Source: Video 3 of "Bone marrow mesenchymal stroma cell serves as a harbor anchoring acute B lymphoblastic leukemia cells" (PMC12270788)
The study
The authors inject mouse acute lymphoblastic leukaemia cells (line L1210) and bone marrow mesenchymal stroma cells (MSCs) separately, 20 min apart, into the circulation of mice. They image the skull (calvarium) bone marrow of the live animals by intravital microscopy, to study how the two cell types behave towards each other.

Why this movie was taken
It is one of three live recordings following individual injected cells in the skull marrow. In the paper's matching still images, L1210 cells are labelled with DiD (red), MSCs with DiI (blue), and blood vessels with FITC-dextran (green); the movie is assumed to use the same colours. It is a single panel without printed labels. Blue and green are visible in the first and last frames, but no clear red. Frame interval, total time and scale are not given; many frames are repeats (about 19 distinct out of 117).

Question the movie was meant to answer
How do individual injected cells move, and how are they positioned relative to each other and to the vessels over time?

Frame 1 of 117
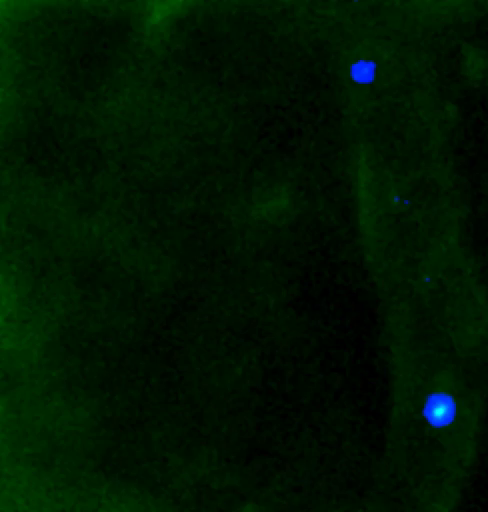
The skull marrow is threaded by wide, thin-walled sinusoids, where slow flow lets circulating cells meet the endothelium. In other work, leukaemic lymphoblasts home here through endothelial E-selectin and CXCL12, the chemokine made by endothelium and resident stroma. Injected MSCs are large, and many are trapped in lung capillaries first, so those reaching marrow may lodge by size as well as by adhesion. Giving L1210 cells and MSCs separately tests whether the two find each other after arriving independently, and whether vessels guide that meeting.

At this moment two DiI-labelled cells, presumably MSCs, lie far apart along a broad channel faintly filled with FITC-dextran, most likely a sinusoid. Both are compact and rounded, as expected of cells that have not spread or begun to crawl. They overlie the channel, but this view cannot separate cells inside the lumen from cells against its outer wall. Tiny DiI-positive specks between them are probably membrane fragments or vesicles, though shed dye is possible. Dextran haze beyond the channel suggests leakage into the marrow or out-of-focus vessels. No DiD-labelled L1210 cell is evident, so no leukaemia–stroma contact can be claimed yet, and a single frame cannot tell arrested cells from moving ones.

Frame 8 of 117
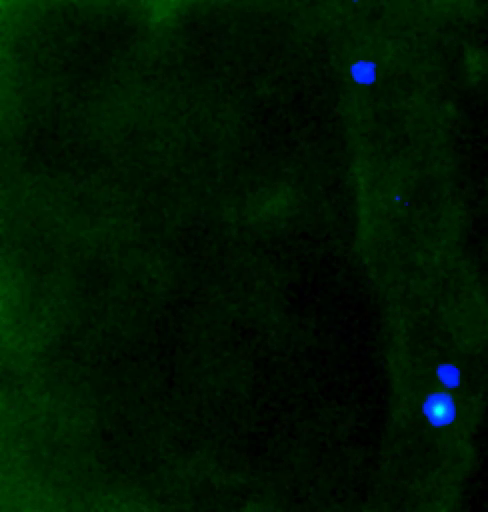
A third DiI-labelled cell, presumably another MSC, has come to lie almost against the larger cell in the channel, with only a thin gap between them. It appears in one step, with no position caught along the way. Delivery by blood flow followed by arrest would explain this more easily than crawling, although the interval is unknown and the cell could have risen into focus from another depth. Division of its neighbour is unlikely, since that cell keeps its size and place.

The two original cells hold their positions and stay rounded, so they are arrested over this interval, by adhesion or by lodging. The larger one may narrow the lumen or slow local flow, making its surroundings a likely stopping place, but one arrival could be chance. Two DiI specks also persist, suggesting attachment, while a third has gone, carried off or out of focus. No DiD-labelled L1210 cell is evident, so any pairing so far is between DiI-labelled cells.

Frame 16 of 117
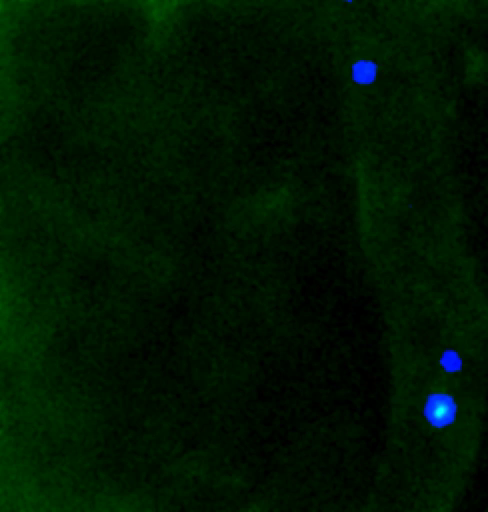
The newly arrived DiI-labelled cell, presumably an MSC, is not firmly bound to its larger neighbour. It has moved away along the channel by roughly two-thirds of its own diameter, widening the thin gap to about one cell width. The larger cell and the distant one keep their places, so tissue drift cannot explain this separation, and their arrest continues.

So short a displacement suggests that the cell is still held back by the vessel wall. It probably rolled or was dragged on weak, reversible adhesions, since a free cell would likely be swept out of view. Active crawling is also possible: the cell has rounded up from a slightly tapered shape, although tumbling would change its outline too. Neither the flow direction nor the interval is known, so these cannot be separated.

The brighter DiI speck has vanished and only a faint one remains, weakening my earlier suggestion that both were attached. Still no DiD-labelled L1210 cell is evident.

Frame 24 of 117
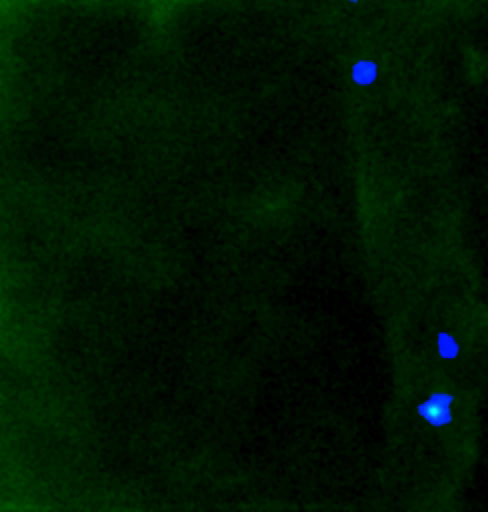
The larger DiI-labelled cell, presumably an MSC, stays arrested although it looks pointed on one side and dented on the other. This is not good evidence of protrusion: point, dent and bright core are displaced the same way, the cell keeps its normal width at that level, and both channel edges beside it shift by a similar amount. A brief tissue movement while those lines were being scanned, such as a breath or heartbeat, would displace cell and vessel together like this. Nothing here shows actin-driven spreading or crawling.

The smaller cell, scanned at another level, again moves along the channel away from it, by about two-thirds of its diameter, widening the gap to roughly one and a half cell widths. It is tapered again, with the narrow end leading. Two similar steps in one direction favour crawling more than before, though slow rolling remains possible.

The distant cell stays round and fixed. DiI alone cannot exclude host phagocytes that took up dye. No DiD-labelled L1210 cell is evident.

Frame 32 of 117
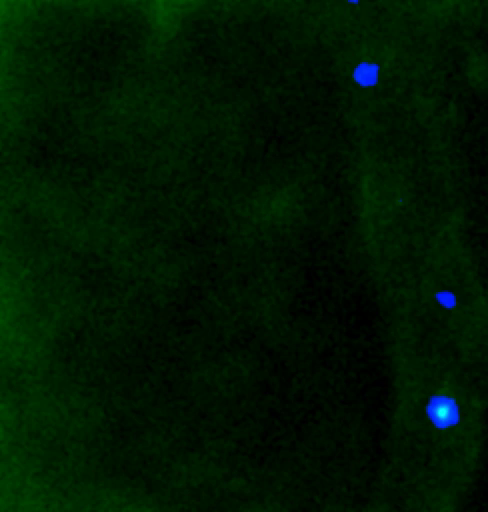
The smaller DiI-labelled cell, presumably an MSC, continues along the channel in the same direction but covers about two of its own lengths, three times its earlier steps. The gap behind it now approaches four of its usual widths, so the near-contact was transient. The recorded images follow one another at even spacing in playback, so this probably is a real acceleration, perhaps from weaker adhesion. Its narrow end now points obliquely toward the edge on the distant cell's side instead of straight ahead, so steady polarised crawling loses support. Slow, intermittent rolling or dragging by flow fits at least as well, although MSCs did not roll on lung endothelium under flow in one study (PMC7933415). Its smaller outline could mean contraction, tumbling or partial loss of focus.

The larger cell has its ordinary round outline and central bright core again, as expected if its previous shape was scan distortion. It and the distant cell remain arrested. A faint DiI speck is visible again where one lay earlier, once the small tissue shift is allowed for; it may be a fragment attached to the wall that drifts in and out of focus. No DiD-labelled L1210 cell is evident.

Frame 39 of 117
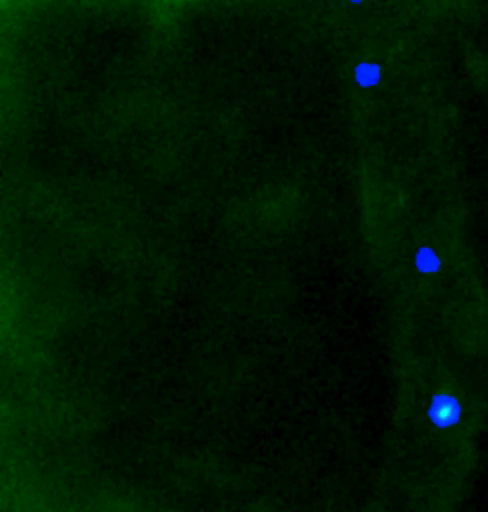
The smaller DiI-labelled cell, presumably an MSC, keeps travelling along the channel away from the larger one, covering nearly two of its diameters, much like its previous step. Its path veers toward the edge on the distant cell's side, roughly where the channel itself bends that way, so the vessel's course is probably setting its direction. Flow-driven rolling along the endothelium explains this well, but crawling along the wall would follow the same curve. My last note discounted polarised crawling because the narrow end had turned obliquely; the cell then veered to that same side, so that objection is weaker.

Its outline is broad again, so the earlier small profile was temporary, probably from tumbling or a change of depth rather than lasting contraction.

The larger and distant cells remain rounded and arrested, sharing only a slight common tissue shift. The moving cell is nearing the distant one but is still several cell widths away, too far to infer attraction. The last faint DiI speck is gone, and no DiD-labelled L1210 cell is evident.

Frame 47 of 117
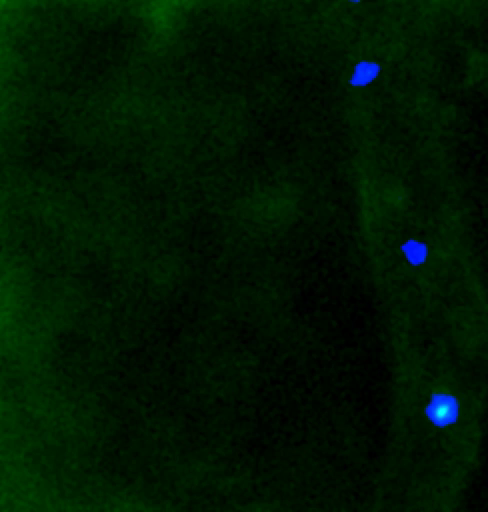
The moving DiI-labelled cell, presumably an MSC, has slowed sharply. After allowing for the small tissue shift shared by its neighbours, it advances only about half a diameter, against nearly two before. The step runs partly across the channel, toward the edge on the distant cell's side, with a blunt point on that side. Much of the point is a sideways displacement of part of the cell rather than a lengthening, so scan distortion may explain it, and it adds little support for a protrusion. The slowing itself is clear: the cell may be held by stronger adhesion, or the local flow may have dropped.

The distant cell looks stretched obliquely into a tip, but both its sides lean together and its width hardly changes from level to level. Tissue moving during the scan would slant a round cell like this, and is more likely than spreading or an adhesive tether. The tip does not point at the approaching cell, still several cell widths away, so mutual attraction gains no support. The larger cell remains round and arrested, and no DiD-labelled L1210 cell is evident.

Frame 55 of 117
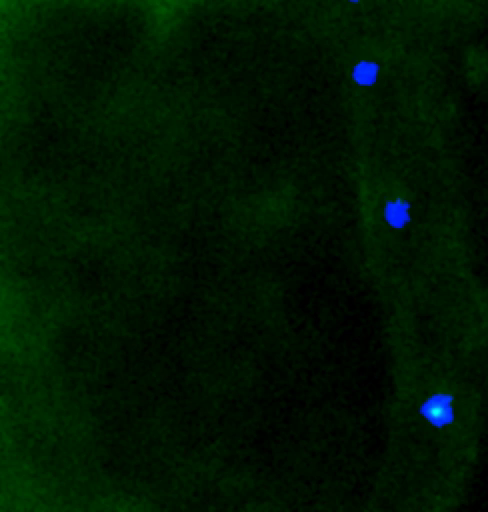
The moving DiI-labelled cell, presumably an MSC, has resumed its travel along the channel, covering just over one and a half diameters while its neighbours barely shift. Its slowing was therefore a pause rather than firm arrest, correcting my suggestion of stronger adhesion. Stop-and-go movement that follows the channel's course fits rolling on bonds that form and break, although intermittent crawling, or uneven flow carrying a loosely held cell, remains possible. Short projections on its leading side could be membrane protrusions, but motion during scanning can also roughen an outline.

The larger cell again looks pointed on one side and dented on the other, as it did once before. As then, its width is unchanged at that level, its bright core is displaced with the point, and the channel edges beside it shift the same way. The recurrence therefore probably reflects another brief tissue movement caught by the scan, not probing by an anchored cell. The distant cell is round again, as expected if its stretching was also scan distortion. It remains several cell widths from the mover, and no DiD-labelled L1210 cell is evident.

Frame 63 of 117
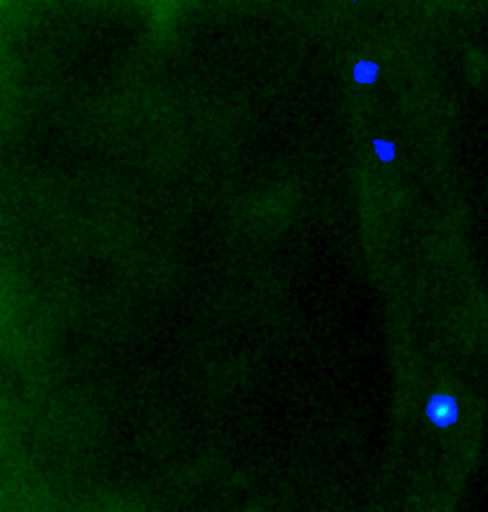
The moving DiI-labelled cell, presumably an MSC, makes its longest step yet, a little over two and a half diameters along the channel, roughly halving its distance to the distant cell to about two and a half cell widths. Its neighbours barely shift, so this is real travel. Going faster after a pause fits rolling, as wall bonds fail and flow carries the cell on, although crawling at varying speed cannot be excluded without a time scale. The approach does not show attraction, because the distant cell lies on the same vessel-guided path.

The mover has lost its several short projections and now has a single blunt point at its front, angled toward the nearer channel edge. This could be a leading protrusion, but its outline has changed at most steps, so tumbling or scan distortion remains likely.

The larger cell has its round outline and central bright core back, as expected if its pointed shape was scan distortion. It stays anchored without spreading. No DiD-labelled L1210 cell is evident.

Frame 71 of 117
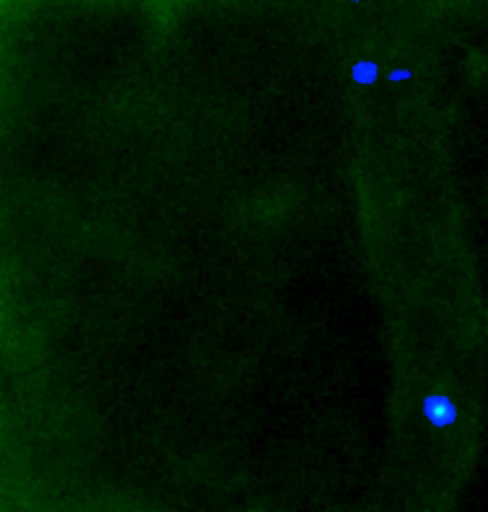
The moving DiI-labelled cell, presumably an MSC, draws level with the distant cell without docking on it. It travels about three and a half diameters along the channel, its longest step so far, while its neighbours barely shift. It also swings away from the nearer channel edge and sideways from the distant cell, leaving a gap of roughly half a cell width. Direct attraction would not predict that swing; flow diverted around an arrested cell would, though a branching lumen or chance could too. Lengthening steps over three intervals suggest that wall bonds are failing and flow is carrying the cell more freely, which weakens the case for crawling.

Its profile is now a thin sliver lying across its path, about half its usual length along the channel, unlike a crawling cell elongated along its track. It may be tumbling or leaving focus. Tissue movement is unlikely, since the distant cell at the same level keeps its shape. Motion against the scan could flatten it this much only in a burst far faster than its average step.

The distant cell stays rounded. The larger cell looks slightly oval, with the channel edge beside it displaced too, so scan distortion is likely; both remain arrested. No DiD-labelled L1210 cell is evident.

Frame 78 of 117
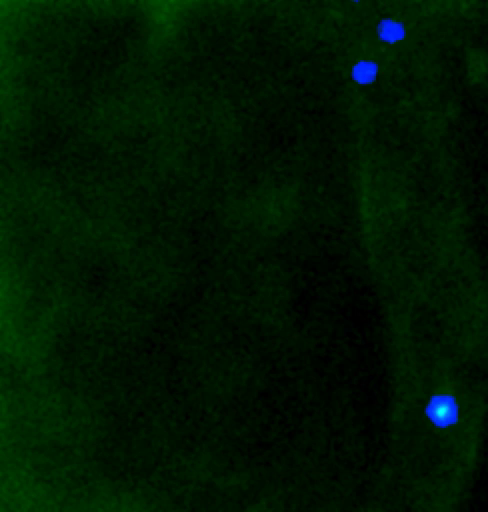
The moving DiI-labelled cell, presumably an MSC, passes the distant cell without being captured. It travels nearly two diameters further along the channel, and the gap widens from roughly half a cell width to one. The close pass, like the earlier near-contact with the larger cell, was therefore transient, giving no evidence of lasting MSC–MSC adhesion. Once past, the cell veers slightly back toward the nearer channel edge. Flow closing in behind an arrested cell would explain this, though a bend in the vessel or crawling around an obstacle could too.

The step is only about three-fifths of the previous one, so my suggestion that wall bonds were progressively failing loses support; stop-and-go rolling on reversible bonds still fits. The mover's thin profile has become full and round again, as expected from tumbling, refocusing or an end to scan distortion, and it shows no leading protrusion.

The distant cell keeps its place and shape, and the larger cell rounds up with only a tiny shift, so both remain arrested. No DiD-labelled L1210 cell is evident.

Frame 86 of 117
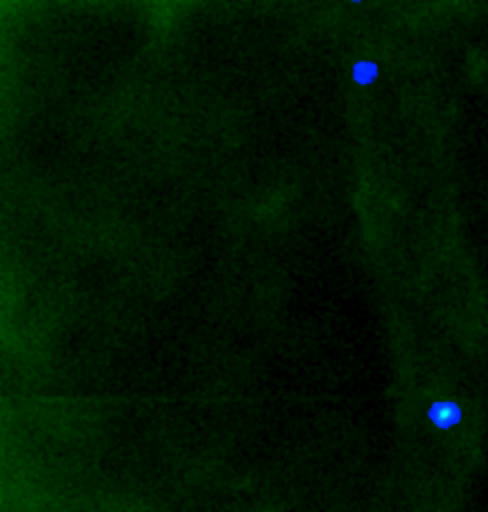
The moving DiI-labelled cell, presumably an MSC, has gone, most likely carried onward along the vessel and out of view. Clearing the field needed just under two diameters of further travel, within the range of its recent steps, so neither sudden detachment nor a change in speed is required. Loss of focus, including by crossing the vessel wall, cannot be excluded. Its whole visible passage past two arrested cells therefore produced no lasting contact.

A DiI-positive edge at the field border was already present before the mover left, so it probably belongs to another, stationary cell or fragment.

The distant cell stays round and fixed, so arrest and transit coexist in this channel. The larger cell looks flatter and slightly displaced, but its bright core stays central and a scan discontinuity crosses just at its upper margin, so motion during scanning explains this better than contraction. No DiD-labelled L1210 cell is evident.

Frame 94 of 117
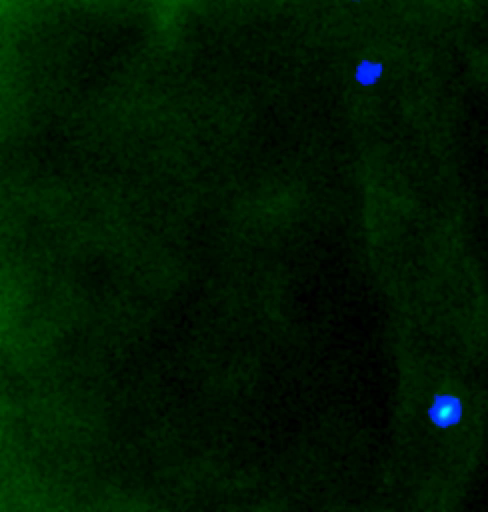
The marrow channel now holds only its two arrested DiI-labelled cells, presumably MSCs. The mover has not returned and no new cell has stopped beside the larger one. My early idea that the larger cell makes a favoured stopping place therefore still rests on one transient neighbour.

The larger cell regains its full, round profile once the scan discontinuity is gone, which supports scan distortion rather than contraction as the cause of its flattening. It carries a small oblique nub, but keeps its bright core central, and small sideways scan shifts have altered its outline before, so this is too weak to count as a protrusion.

The distant cell becomes slightly angular and shifts a little sideways. The channel edge moves the same way, so tissue motion explains this better than crawling. The DiI-positive edge at the field border has nearly vanished, leaving my suggestion that it was stationary uncertain. No DiD-labelled L1210 cell is evident.

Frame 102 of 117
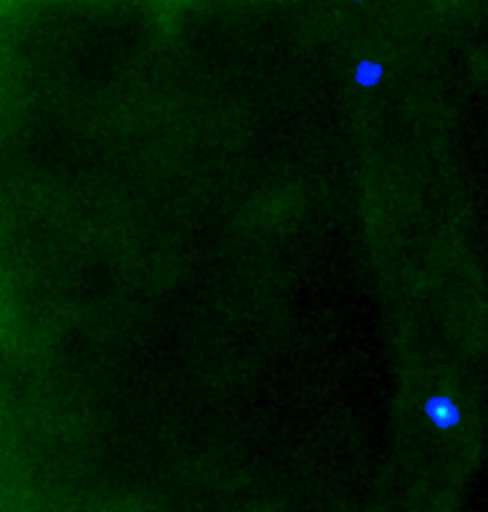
The two DiI-labelled cells, presumably MSCs, remain arrested, and no other cell enters the channel. The larger cell looks like an oblique oval, but both its sides lean together with little change in width, and the channel edge at the same level is displaced too. Tissue movement during the scan therefore explains the lean better than shear or rocking on its adhesions. It loses the small nub, so that was not the start of a protrusion. Its centre shifts by only about a tenth of a diameter while the distant cell stays in place, and its bright core stays near the centre, so migration gains no support.

The distant cell is round again in the same place, so its angular outline was not spreading. The DiI-positive edge at the field border is slightly clearer again but still much fainter than when the mover was crossing; a small depth change, dye loss or a different object could explain this, and it cannot be identified. No DiD-labelled L1210 cell is evident.

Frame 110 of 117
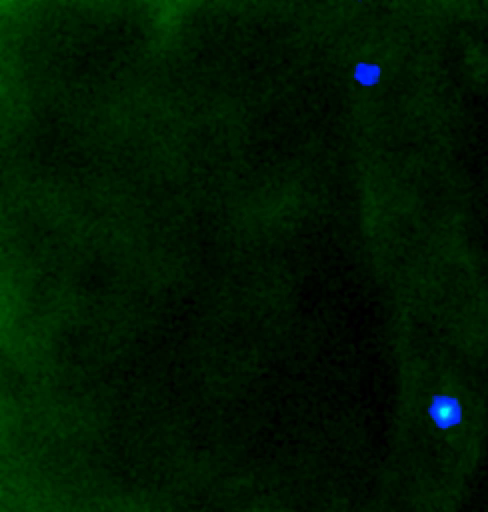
The two DiI-labelled cells, presumably MSCs, stay arrested in a channel that no other visible labelled cell enters. The larger cell loses its oblique lean and becomes round again with slightly angular corners, its bright core central. Its centre returns by about a tenth of a diameter, and the channel edge beside it moves back the same way, so tissue and scan motion probably account for both. Sustained spreading or migration gains no support.

The core remains bright in the dextran channel as well as in DiI; bleed-through from concentrated dye is likely, although dextran uptake is possible.

The distant cell looks slightly flatter but barely moves, a change too small to separate from focus or scanning. The DiI-positive edge at the field border has nearly vanished again, although the tissue sits about where it did when that edge was brightest. Small sideways tissue shifts alone therefore do not explain its fading; a change of depth, dye loss or departure could. No DiD-labelled L1210 cell is evident, so leukaemia–stroma pairing remains untested here.

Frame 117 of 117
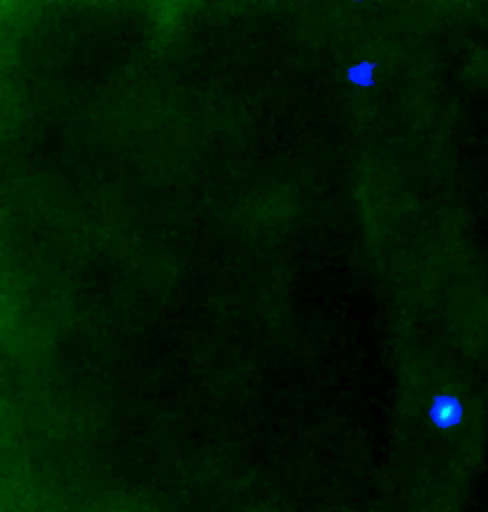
The distant DiI-labelled cell, presumably an MSC, looks blunt on one side and concave on the other, but this is probably not a contraction. A band of the cell is displaced sideways without losing width, and the channel edges at that level appear displaced the same way. Sliding that band back restores the cell's usual round shape, so tissue movement during the scan explains both the outline and the shift of about a quarter of its diameter better than adhesive tethers, flow or crawling. As this is the last frame, persistence cannot be tested; its earlier distortions all reversed.

The larger cell stays round and anchored. The DiI-positive edge at the field border is slightly clearer again but remains faint, so its identity stays open.

Overall, two cells remain arrested while a third passed through along the vessel without lasting contact. No DiD-labelled L1210 cell is evident, so this recording shows no leukaemia–stroma pairing.

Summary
Injected cells that reach marrow sinusoids can be held at the wall or pass on, depending on the balance between adhesion and flow. Here two rounded DiI-labelled cells, presumably MSCs, stay arrested along a FITC-dextran channel from frame 1 to 117. A third appears beside the larger one by frame 8, probably delivered by flow. It leaves in short steps of about two-thirds of a diameter (16–24), travels about two diameters per image (32–39), nearly pauses (47), then resumes with longer steps (55–63). It draws level with the distant cell at 71 after its longest step, about three and a half diameters, passes it by 78 and has left view by 86. Its stop-and-go path along the vessel could be rolling on reversible bonds, intermittent release by flow, or crawling; without a time scale these cannot be separated. In mouse lung, MSCs moved in hops and lodged by size, and did not roll (PMC7933415), so rolling should not be assumed.

Neither arrested cell visibly spreads or migrates. The point and dent of the larger cell (24, 55) and the odd shapes of the distant cell (47, 117) are best explained by tissue moving during the scan. No further cell is seen to stop in the channel by frame 117.

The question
The movie answers partly. For DiI-labelled cells it clearly shows two behaviours within one vessel-like channel: arrest (frames 1–117) and onward transit (8–78, gone at 86). The mover follows the channel, and its close approaches to the arrested cells (8 and 71) are transient, so vessel course rather than cell–cell attraction probably sets its position. One mover cannot establish a general rule. Speed, flow direction and whether cells lie inside the lumen or against its outer wall remain unknown. L1210 behaviour and L1210–MSC positioning are not answered: no DiD-labelled cell is evident in any recorded image, although the study's two companion recordings show DiD strongly. Unlabelled or out-of-focus leukaemia cells are not excluded.

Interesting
First, the channel is nearly three diameters of the larger cell and about four of the distant cell across, and the mover passes the distant one. This favours wall adhesion over size trapping, though the larger cell spans over a third of the width and could still slow local flow. Confidence is moderate, since depth is unknown. Z-stacks with an endothelial label, plus VCAM-1/VLA-4 blockade, would test it.

Second, the mover's speed varies about sixfold between evenly spaced images, and it passes an arrested cell by swinging aside. Bonds that form and break, or uneven flow, could each do this. Confidence in the uneven travel is high, in its cause low. Faster imaging with a flow tracer and a known interval would separate rolling, hopping and crawling.

Third, only the larger cell keeps a bright core in the dextran channel. Bleed-through from concentrated DiI is likely, but dextran uptake, or a host phagocyte that acquired dye, is possible. In the companion recordings DiI-labelled bodies are smaller than the largest DiD-labelled ones, unexpected if those are single cells and MSCs are the larger type, so DiI alone may not mark whole MSCs. Confidence is low. Single-dye controls, spectral unmixing and genetically tagged MSCs with a macrophage marker would test this.

